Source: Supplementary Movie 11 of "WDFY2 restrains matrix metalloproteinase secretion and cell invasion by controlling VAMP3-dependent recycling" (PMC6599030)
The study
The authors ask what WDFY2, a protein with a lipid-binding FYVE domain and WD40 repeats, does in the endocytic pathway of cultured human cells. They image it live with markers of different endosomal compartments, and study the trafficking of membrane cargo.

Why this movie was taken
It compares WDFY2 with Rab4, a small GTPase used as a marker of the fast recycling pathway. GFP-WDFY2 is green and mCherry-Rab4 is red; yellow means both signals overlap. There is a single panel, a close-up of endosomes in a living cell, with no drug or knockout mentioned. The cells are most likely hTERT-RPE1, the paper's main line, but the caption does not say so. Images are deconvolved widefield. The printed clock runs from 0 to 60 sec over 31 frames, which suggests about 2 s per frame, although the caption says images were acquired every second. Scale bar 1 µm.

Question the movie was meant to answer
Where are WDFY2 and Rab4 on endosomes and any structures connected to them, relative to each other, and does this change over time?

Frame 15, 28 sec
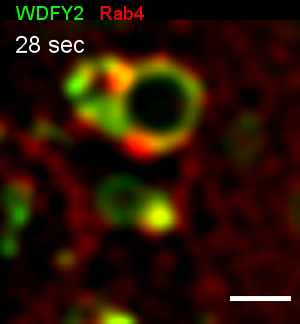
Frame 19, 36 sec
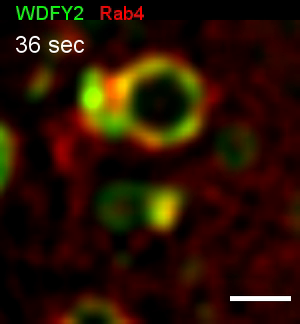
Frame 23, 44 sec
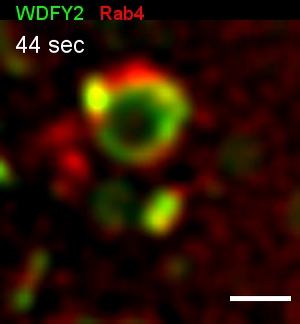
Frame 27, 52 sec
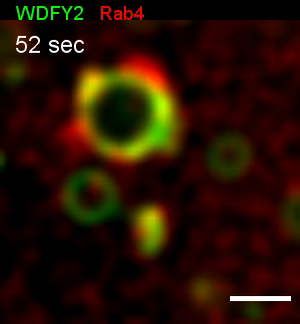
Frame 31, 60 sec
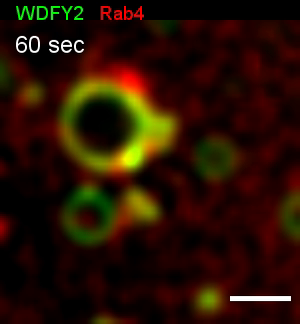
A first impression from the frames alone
Tubule and vacuole jump apart, then the tubule hovers nearby and reconnects repeatedly. Seen: at 50 s vacuole and tubule lie clearly apart after moving in opposite directions while the large endosome stays put. The tubule is back at 52 s, a WDFY2 link appears at 54 s, is nearly absent at 56-58 s and is present again at 60 s. A free carrier on a motor would be expected to leave. Inference: an elastic unlabelled tether, an ER or actin scaffold holding both, or intermittent docking. With the large endosome's 12-20 s episode, this makes two endosomes in one minute that nearly release a tubule without losing it.

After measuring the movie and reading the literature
Endosome tubule jumps away briefly, then returns
In one endosome, a recycling tubule looked detached in a single video frame and was back beside its endosome two seconds later; it may have stayed joined by a membrane neck too thin to see, but the movie cannot prove this.

Early endosomes send out recycling tubules that are cut to release cargo. Here one endosome carries a tubule rich in WDFY2 and Rab4. The first reader saw them jump apart at 50 s, then hover and reconnect repeatedly. Whether the neck was cut cannot be settled: 3D, a membrane marker, FRAP and ER or actin imaging are lacking, and departures of free carriers were not counted.

The jump is real, once, in one pair. The endosome moved 0.39 µm and the tubule 0.54 µm the opposite way; the tubule came back 0.66 µm in the next frame, against 0.04-0.28 µm in its 13 other steps. No frame is duplicated or shifted, and tubule signal is continuous.

Repeated reconnection is not confirmed. WDFY2 signal along the join is 41 and 45 before, 0 at 50 s, then 22, 48, 15, 8, 47. One of 16 measured frames has a clear gap; 58 s is ambiguous. The pair stays farther apart than before until 60 s.

At 50 s the endosome carries a tapering WDFY2 stub on the tubule side (53 against a median of 2), which the reader missed. About 0.3 µm is dark beyond it. A cut neck would also leave a stub, so it marks the attachment site but does not show continuity.

I favour an unseen intact neck: about 45% stretched in plane, 17% arched out of focus. For it are the short dark stretch, the link's return within 2 s, and a faint neck in Movie 9 that looks broken but stays one component at lower cuts. Against it: zero green in the gap, although background is clipped; no Rab4 bridge; no endosome recoil; and a tubule no longer than in some attached frames. The endosome also changed depth (hole/rim 0.63 to 0.06). Scission with holding (13%), scission with rejoining (12%) and chance return (10%) stay open.

None of five movies opened has a verified gap and return; Movie 7 has an unproven look-alike. The large endosome's 12-20 s episode is not a second case, because the rod's far end is off the image.

The paper does not describe the event in the passages read. Supplementary Fig. 6a shows this pair but stops at about 34 s. The nearest opened work reports kiss-and-run with unsuccessful fission attempts at sorting endosomes. What is new is one brief tubule excursion, probably an ordinary near-scission.

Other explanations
1. Neck intact but arched out of the focal plane, about 17%. For: vacuole changed depth at 46-50 s (hole/rim 0.63 to 0.06). Against: vacuole and tubule are both sharp at 50 s, so a simple tilt of the tubule is not enough. With the preferred reading, an intact neck totals about 62%.
2. Scission, carrier held nearby by ER or actin without rejoining, about 13%. For: dark gap; distance 1.05-1.15 µm for 52-58 s. Against: WDFY2 link at 52, 54 and 56 s. Scaffolds not imaged.
3. Scission then rejoining (kiss-and-run or re-fusion), about 12%. For: gap then link; known for other vesicles. Against: single event, no test of membrane or content mixing.
4. Free carrier returning by chance, the link being overlap or a second short protrusion, about 10%. For: one event; departure statistics not measured. Against: return in one frame to the side with the stub; halo is 0 at the link at 52-56 s.
5. Artefact or mistaken identity, about 3%.
The large-endosome episode (12-20 s) cannot count as a second case: the rod runs to the image edge and under the clock text, so its far end is unseen.

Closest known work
Nearest opened: PMC9359993 (passages around search words). FERARI-dependent kiss-and-run of Rab11 and Rab5 vesicles with SNX1 sorting endosomes in worm and HeLa; 4-s steps in HeLa residence times, read as unsuccessful fission followed by another attempt. Same: non-productive separation at sorting endosomes. Differs: docking vesicles, not a tubule on its parent endosome. Left as new: one WDFY2/Rab4 tubule showing an apparent gap for one frame at 1.66 µm centre distance and returning; mechanism untested.
PMC9274145 (passages): coronin 1C confines actin at the bud neck; its loss stalls fission. Same: buds held before fission. Differs: late-endosome buds; no rebound in the passages read.
PMC5412567 (abstract opening only): spastin-IST1 tubule fission at ER contacts. Not opened.
PMC8353527 (abstract opening only): LITAF and scission of recycling tubules of about 50 nm, below this resolution. Not opened.
PMC4634643 (ER contacts and endosome fission): not available.

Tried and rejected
Rejected: duplicate or spliced frame and whole-field shift; swapped object, by continuous signal; halo overlap as the 52-56 s link (halo 0 at its weakest point).
Negative: no Rab4 bridge above background; tubule length at 50 s not exceptional; no protrusion above halo at 58 s.
Discarded: first ring tracker, which hit its search limit; tracking of the small right-hand vesicle.
Withdrawn from my first draft: the stub as evidence for continuity, and elongation at 50 s as evidence of stretch.
Not done: departure rate of free carriers, detection limit for a thin neck, component test that settles the Movie 7 rod.

